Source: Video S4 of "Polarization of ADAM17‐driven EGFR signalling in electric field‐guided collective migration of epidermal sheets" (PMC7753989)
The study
The authors apply direct-current electric fields of a strength like that in wounds to monolayers of HaCaT cells, a human keratinocyte line, in an electrotaxis chamber. They track the cells and test what the membrane sheddase ADAM17 and the receptor EGFR do in the response.

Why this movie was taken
It compares two siRNA treatments in the same field, 100 mV/mm. Left panel: negative control siRNA (NC). Right panel: siRNA against ADAM17 (siADAM17). The images are grey transmitted light with no fluorescent reporter. The white arrow runs from + (anode, left) to − (cathode, right). Red marks and lines appear to be the tracks of selected cells, and blue arrowheads appear to mark track ends; the paper does not explain them. The methods give one image every 5 min for 6 h; no clock is printed. The white scale bar is unlabelled; the matching figure gives 50 µm.

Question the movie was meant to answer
Does lowering ADAM17 affect how the cells of the sheet move in an electric field, in direction, speed or shape?

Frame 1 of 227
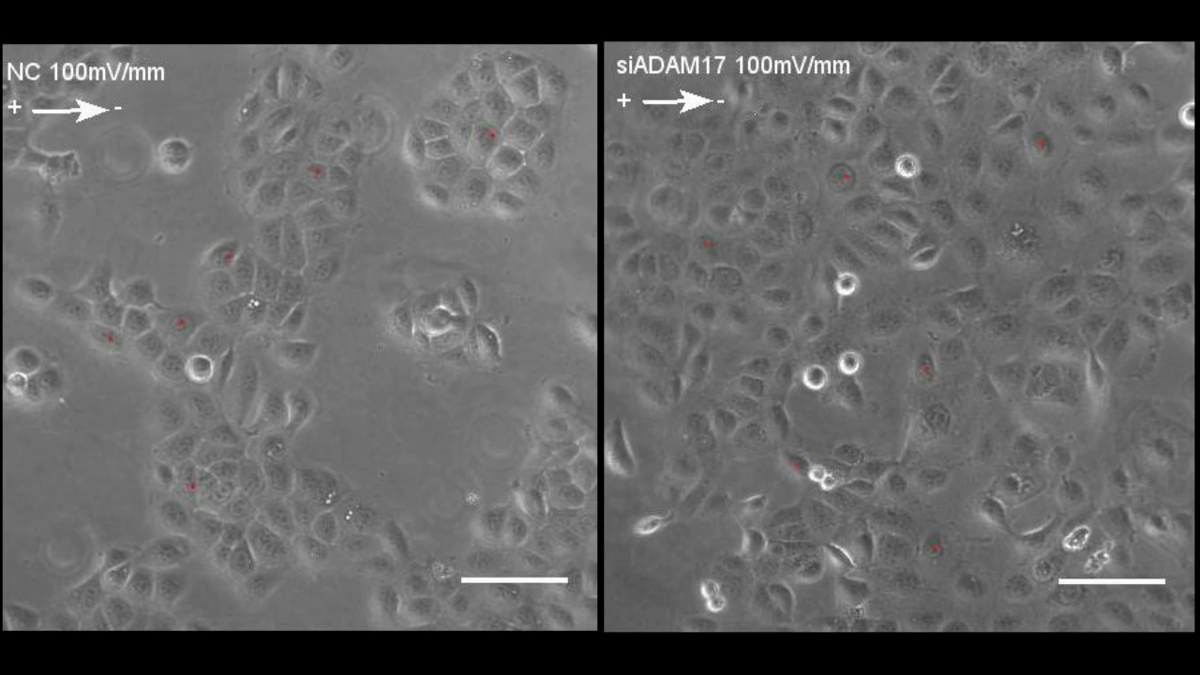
These HaCaT keratinocytes stand in for the epidermal sheet that closes a skin wound. In skin, the epithelium pumps ions to hold a voltage across itself; a break short-circuits it, and the resulting field has its cathode at the wound. Keratinocytes in other work crawl toward the cathode [PMC4437307], but HaCaT sheets have been reported to move collectively toward the anode in 50-200 mV/mm [PMC10365154], so the heading here cannot be assumed. Actin-driven protrusions would do the crawling, while cadherin junctions couple neighbours so that groups move together. EGFR signalling supports this response, and ADAM17 can feed it by cutting membrane-anchored ligands such as HB-EGF and amphiregulin free to bind the receptor. The experiment asks whether cells with less ADAM17 still read the field and move as well.

At the start, neither population shows a shared front-rear polarity along the field axis: most cells are flat and polygonal, packed like cobblestones against their neighbours. Bright, rounded cells are probably dividing or loosely attached, which this contrast cannot separate. The control cells form islands and strands with free margins beside bare substrate, whereas the siADAM17 cells make a nearly continuous layer with small gaps. That matters, because crowding and free edges alone can alter speed and shape. The marked cells have no track yet, so a single frame says nothing about motion.

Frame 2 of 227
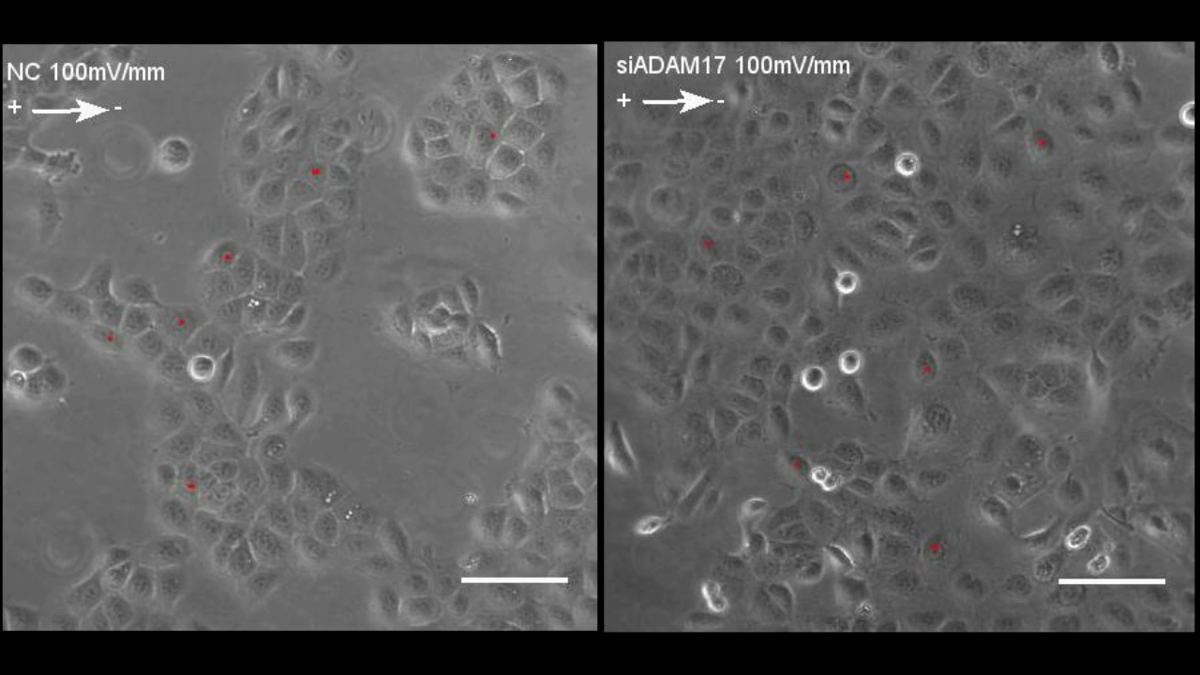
Neither population has yet shown a directed response. In both, the marked cells stay within about a nucleus width of where they started, and their neighbours keep the same contacts. Reading a field takes time, because receptors and signalling must become asymmetric before protrusions and traction follow; in this study's companion movie of untreated HaCaT cells in the same field, no net drift shows for about the first 30 min. One short step therefore cannot separate the treatments.

The siADAM17 cells are nevertheless not inert. Near the lower left of the sheet, one cell draws up into a brighter, thicker body while still joined to a neighbour by a narrow tail, probably through actomyosin contraction or partial loss of adhesion. A cell bordering the central gap puts out a thin process. These look like ordinary local shape changes, with no common direction along the field. The round cells beside that gap remain round, so whether they are in mitosis or loosely attached is still open.

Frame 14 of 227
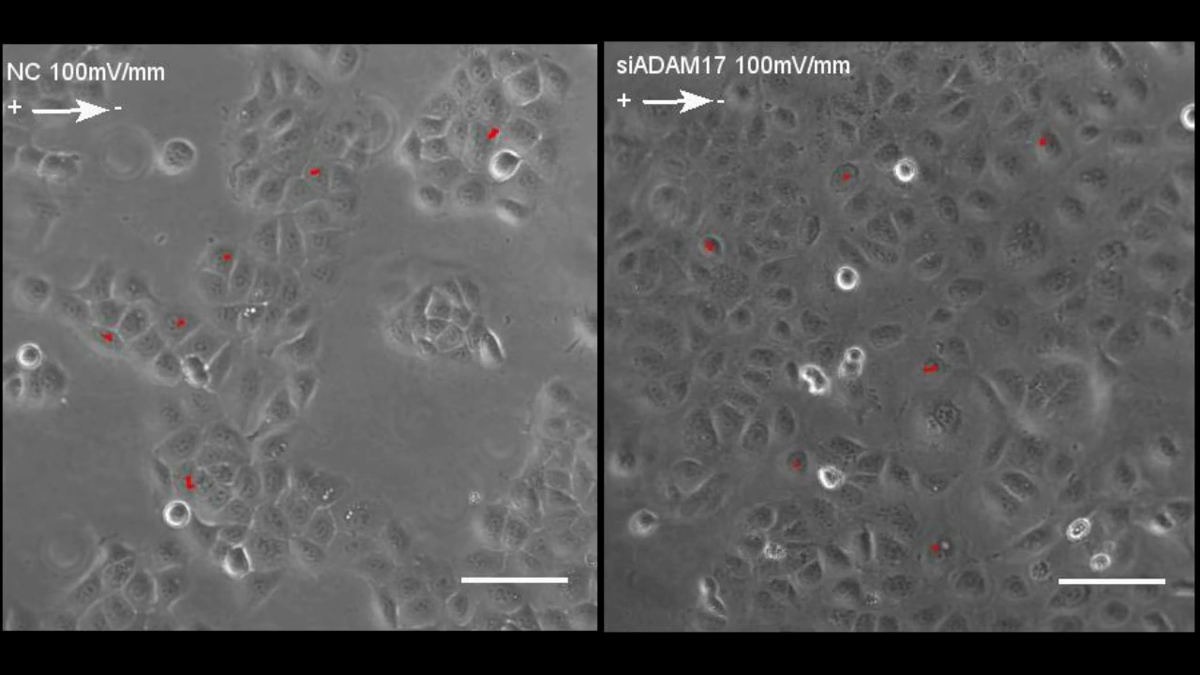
Division, not directed migration, dominates this interval, and it suggests what many round cells are. A round control cell in the left strand cleaves, and its daughters start to flatten. Other control cells round up while still among their neighbours, probably entering mitosis as focal adhesions loosen and cortical tension rises. In the siADAM17 sheet, one round cell beside the central gap elongates and becomes two-lobed, as if a furrow were closing, and its neighbour gains a waist by the end. These look like attempts at cleavage with less ADAM17, but no separate, spreading daughters are visible yet, and so few events cannot compare rates.

The siADAM17 cell with the tail withdraws it and flattens again, so its thickening was temporary. Just below, a small cell shrinks into a blebbed, granular body, probably dying.

Tracks remain shorter than a cell and point in different directions, and neither population as a whole drifts relative to its surroundings. With one image per 5 min, about 35 min have passed, so a directional bias may still be building.

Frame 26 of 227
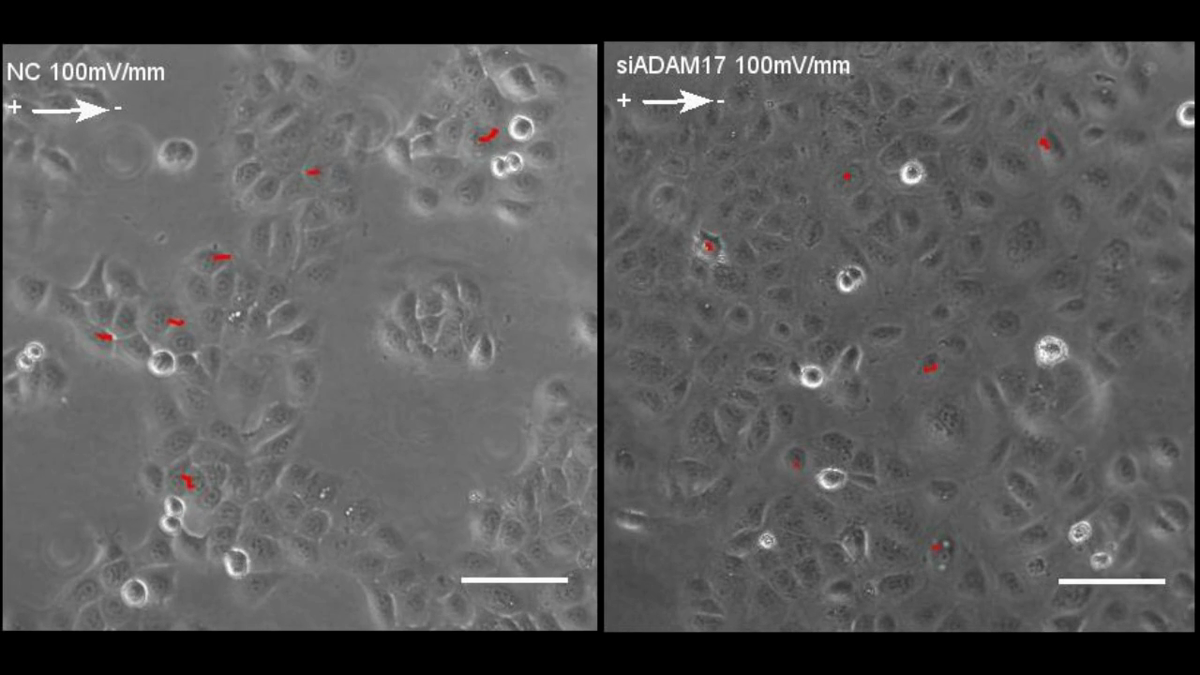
The control cells begin to move together, and they head toward the anode. All six marked control cells shift that way by a few micrometres, bright granules inside a strand cell go with them, and the strands and islands as a whole creep about 2 µm in 30 min, while the bare substrate between them stays put. The slow, shared shift fits polarity and traction building up after the field has acted for half an hour, although the movie has no field-free panel to prove it. The marked siADAM17 cells barely move and share no heading; crowding could contribute.

Cell division continues in both. Three round control cells split into small paired daughters, and a round siADAM17 cell above the central gap cleaves too. Of the earlier two-lobed cells beside that gap, one becomes a single round body again and the other flattens and spreads as one outline, so a regressed furrow or daughters lying over each other are both possible.

Next to a broad, flat siADAM17 cell, a spread cell abruptly contracts into a bright, blebbing body; a marked cell does likewise more mildly. Actomyosin contraction probably drives both, but death and mitotic entry remain possible.

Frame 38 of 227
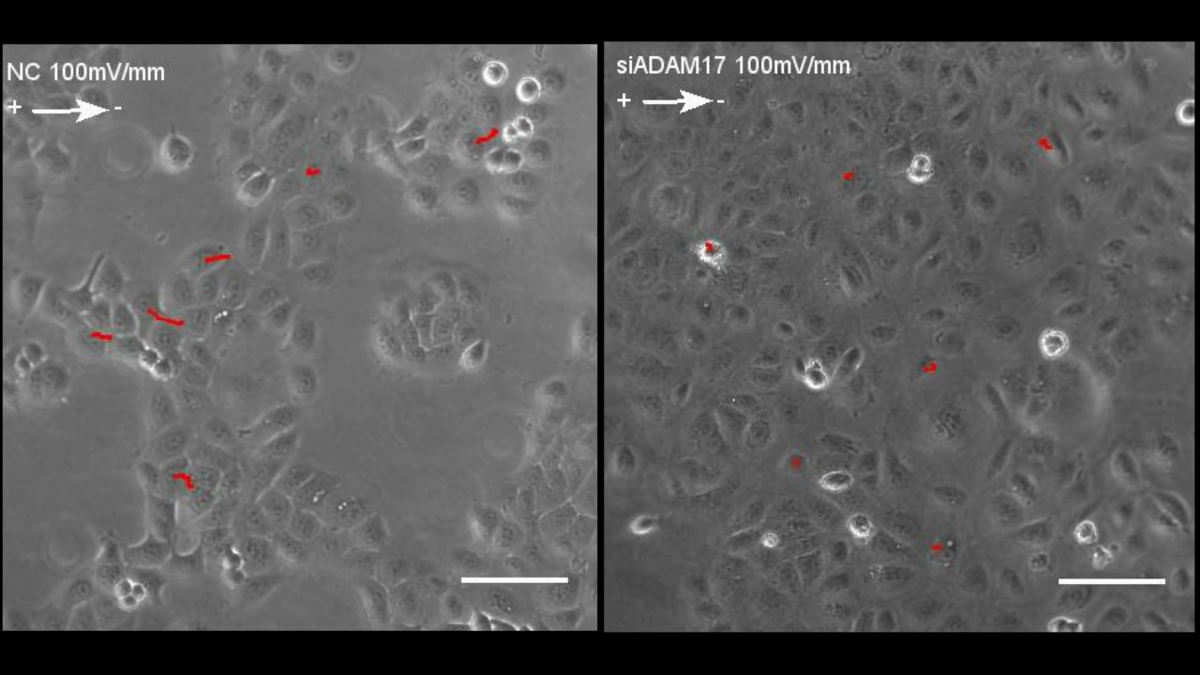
The control cells keep drifting toward the anode at their fastest pace so far, about 4 µm/h across strands and islands, so the response is collective rather than confined to a few cells. Most control tracks lengthen that way; one does so partly in a single step, with no comparable shift of the nearby nucleus, so tracking may exaggerate this movement. No marked cell advances clearly toward the cathode. The siADAM17 tracks hardly grow, but their denser packing could contribute.

Division goes on at the same time, and the control cells now show its recovery phase. Two rounded cells in the left strand cleave and a third becomes lobed, while an earlier pair of daughters at the strand's margin loses its bright, rounded shape and flattens onto the substrate, presumably by rebuilding focal adhesions. The siADAM17 cells follow the same course: one round cell splits, and the cell that cleaved above the central gap flattens within a few frames. Rounding, cleavage and respreading therefore still work with less ADAM17.

The contracted siADAM17 cell beside the broad, flat cell becomes smooth and round, which favours mitotic entry over death; the marked cell remains bright and irregular.

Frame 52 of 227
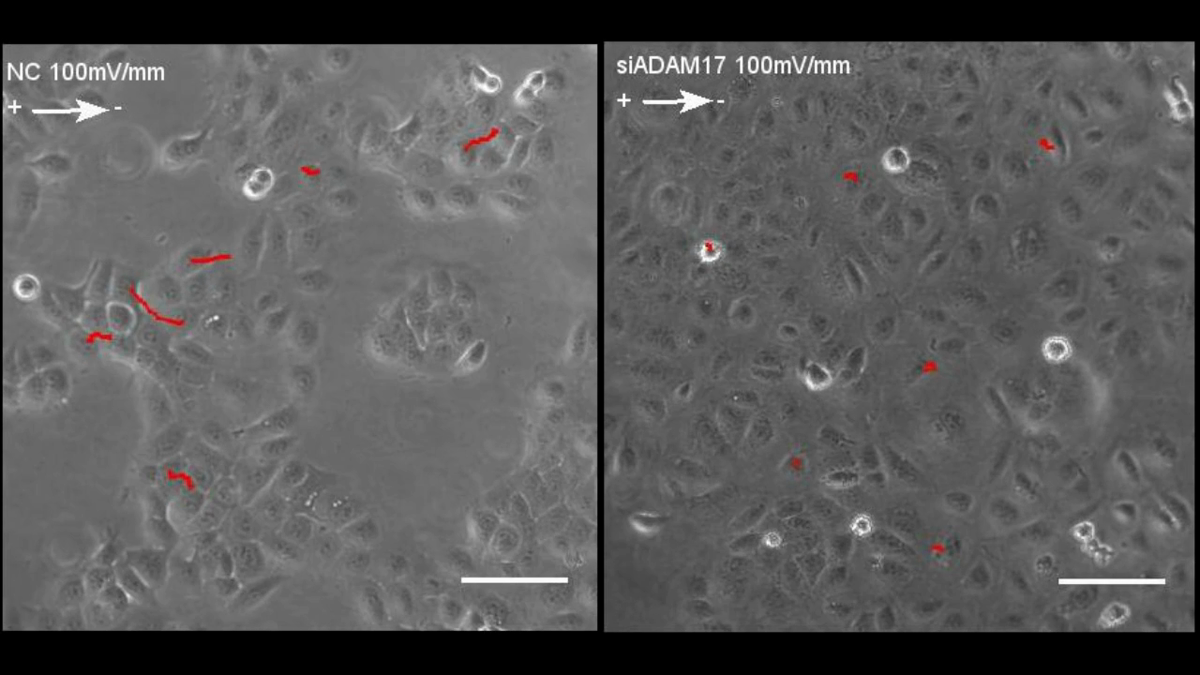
The anodal response of the control cells is now sustained. All six control tracks end on the anodal side of their starts, most having lengthened over this interval. Granules inside one strand cell shift the same way, and the anodal margin of the isolated island advances, while debris on the bare substrate stays put, so stage drift is unlikely. The heading opposes that of keratinocytes in many other studies but matches HaCaT sheets in comparable fields [PMC10365154]. The pace eases to about 2.4 µm/h, perhaps as the first burst of polarisation settles or as more cells divide. Lamellipodia probably drive the movement, but none is clearly resolved, and this movie has no field-free panel.

The siADAM17 tracks remain small clusters, fitting weaker motility or simply a crowded sheet.

Division continues in both. Round control cells cleave while earlier daughters flatten back among their neighbours. In the siADAM17 sheet, one pair spreads as an adjacent cell rounds up, and the marked, irregular cell becomes smooth and round, favouring mitotic entry over death.

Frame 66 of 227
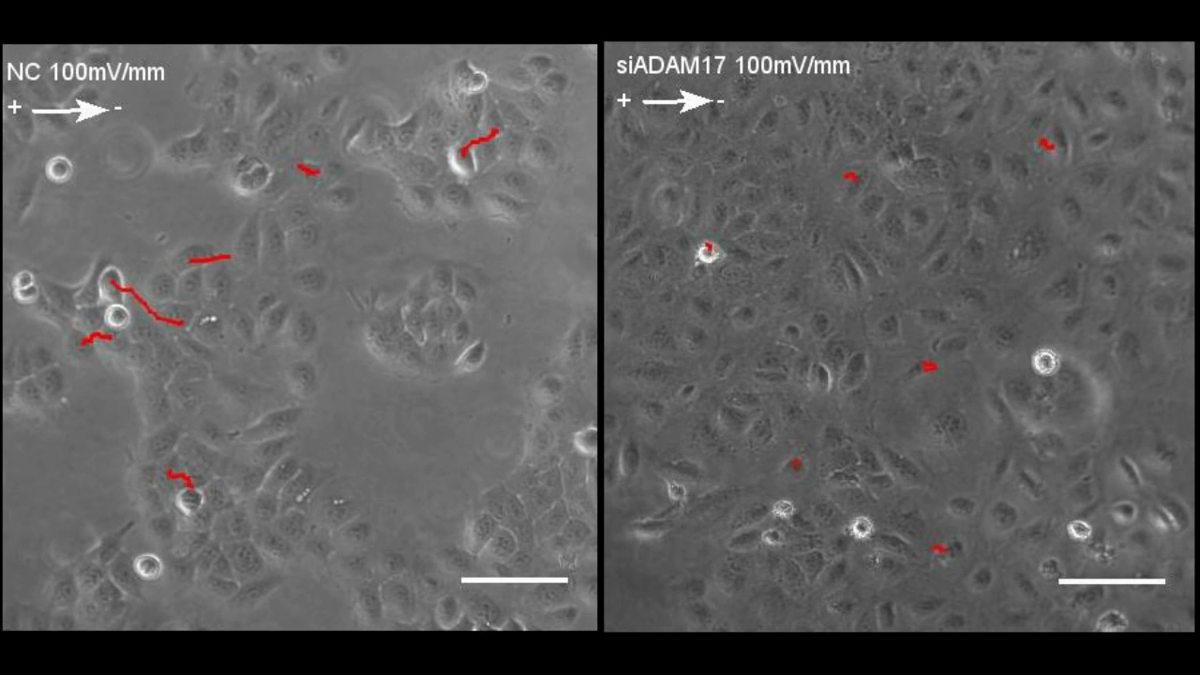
Mitosis now interrupts migration in some control cells while the population keeps drifting toward the anode at about 2 µm/h. The marked cell with the longest track advances further, then its body thickens and brightens at the track end as it begins to round up. The marked cell in the upper strand also draws up, so both will probably pause while adhesions loosen. The other control tracks lengthen only slightly, which fits the slower pace of the strands around them rather than a response carried by one cell. Several unmarked cells round within a few frames, including an isolated one with no neighbours, so rounding does not require crowding. One round cell cleaves and earlier daughters flatten.

The siADAM17 tracks remain almost unchanged, yet these cells still remodel quickly: a round cell splits and its daughters largely flatten within about 25 min. Weak displacement therefore does not reflect a general inability to reshape, though crowding may still limit travel. The marked round cell has not cleaved, leaving mitosis unproven there.

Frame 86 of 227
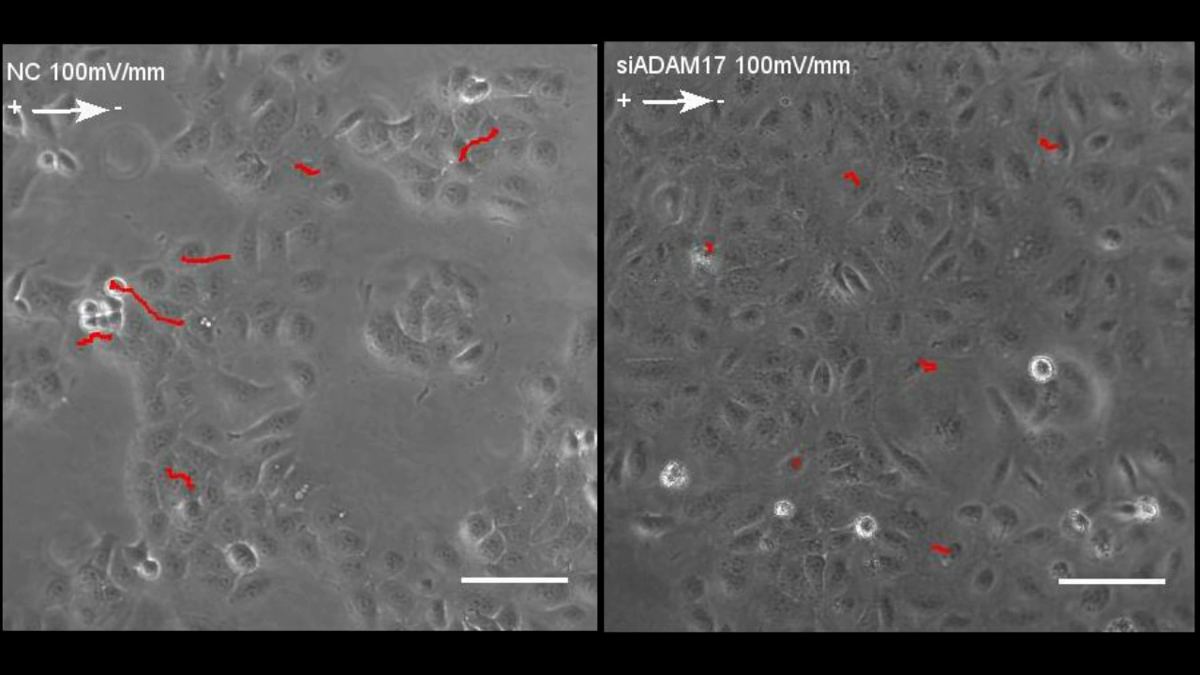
Two of the marked control cells divide, which explains why their advance stops, while the drift of the control population toward the anode slows to about 1.5 µm/h. The marked cell in the upper strand cleaves into two daughters that flatten within about 20 min. At the strand's anodal margin, the marked cell with the longest track rounds up beside two other rounded cells; all three cleave in turn, leaving a tight cluster of small daughters with one of them at the track end. Loss of adhesion and traction in mitosis is the likely reason for these pauses, since other control tracks still creep anodally. A round cell near the foot of the left strand elongates, cleaves, and one daughter flattens well before the other, over about 45 min. The isolated round cell also cleaves and its daughters begin to flatten, so neighbours are not needed for this cycle.

The siADAM17 tracks barely change. Their marked round cell suddenly loses its bright, round outline without clearly visible daughters: respreading, obscured division or lysis are all possible, so mitosis remains unproven there. Other siADAM17 cells contract and bleb or stay round.

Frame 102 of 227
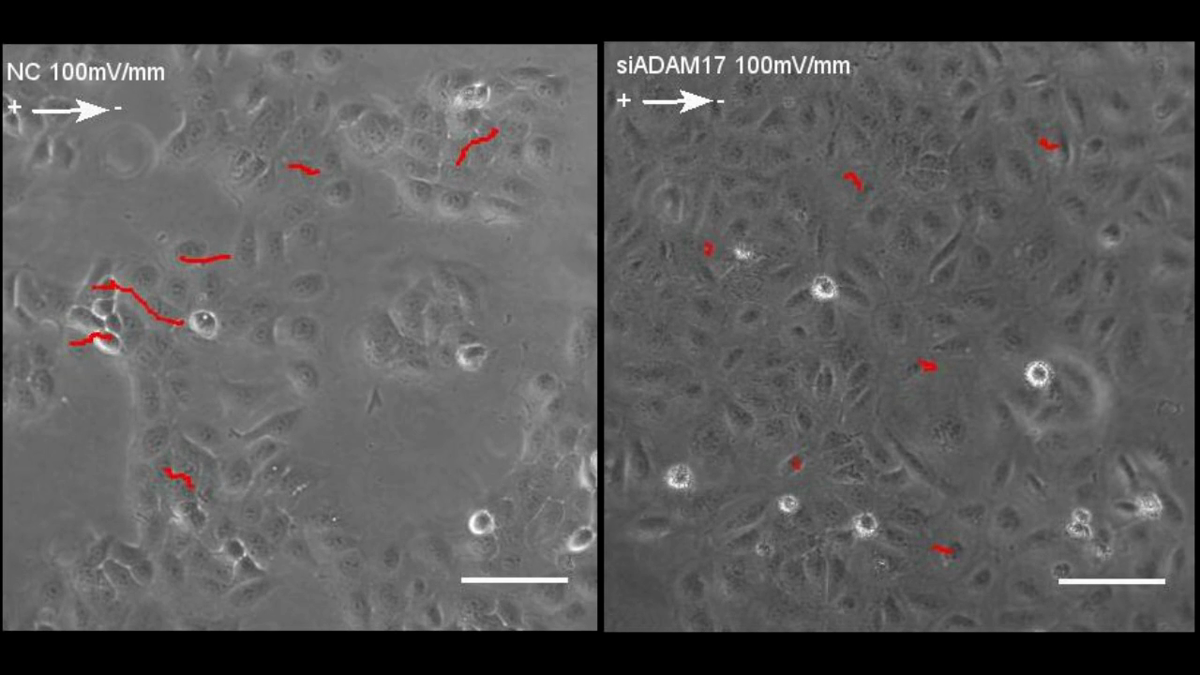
Control cells complete another round of division, while their drift toward the anode continues unevenly. The round cell near the foot of the left strand cleaves and its daughters soon begin to flatten; the tight cluster at the strand's anodal margin loosens and spreads. Other control cells round up, including one on the isolated island's cathodal side. The longest track, stalled beside this cluster, extends anodally again in the second half of the interval. The small daughter at its end flattens almost in place meanwhile, so the track has probably passed to another cell and is weak evidence for regained traction. Two or three other control tracks creep the same way.

The siADAM17 tracks hardly change, yet one cell of a spindle-shaped pair contracts within a few frames into a bright, granular body and stays round: mitotic entry or early death. The bright material beside the marked, formerly round cell condenses and moves away toward the cathode while the mark stays behind. Death or detachment now seems more likely than my earlier mitosis reading, and that track is weak evidence about migration.

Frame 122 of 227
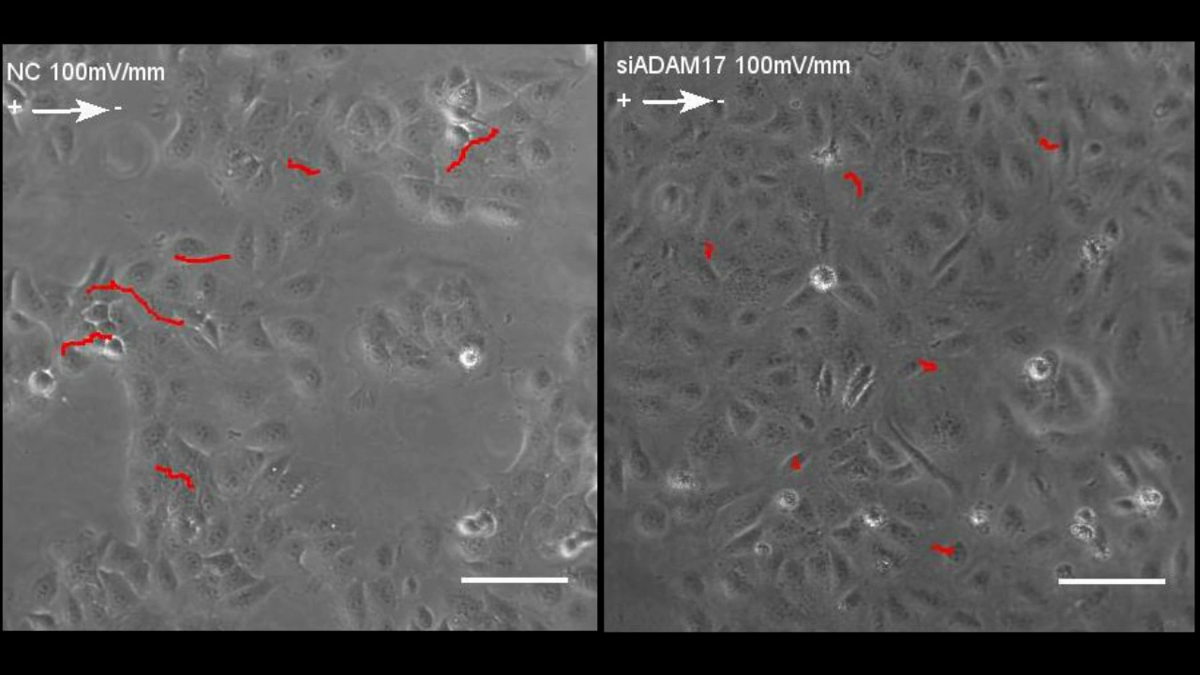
The control cells keep their slow advance toward the anode, about 1.4 µm/h across the strands, while division goes on around them. Five or six of their tracks lengthen slightly that way, including the one beside the daughter cluster at the strand's margin, so the bias is shared. The round cell near the start of the longest track cleaves and its daughters flatten into tapered shapes within minutes. A round cell on the cathodal side also splits, and one at the anodal free edge rounds up.

The siADAM17 marked cells stay almost fixed, and rounding there more often ends without visible cleavage. Three long-rounded cells lose their bright, smooth outline, two becoming granular and one blebbing; failed mitosis or death seems more likely than division, although respreading is possible. The bright body that left the marked cell glides over the sheet toward the cathode, accelerating, and then lodges beside another cell. That fits a detached, dying cell carried by fluid, perhaps electroosmotic flow, rather than crawling. Local loss of viability could therefore also weaken the siADAM17 comparison.

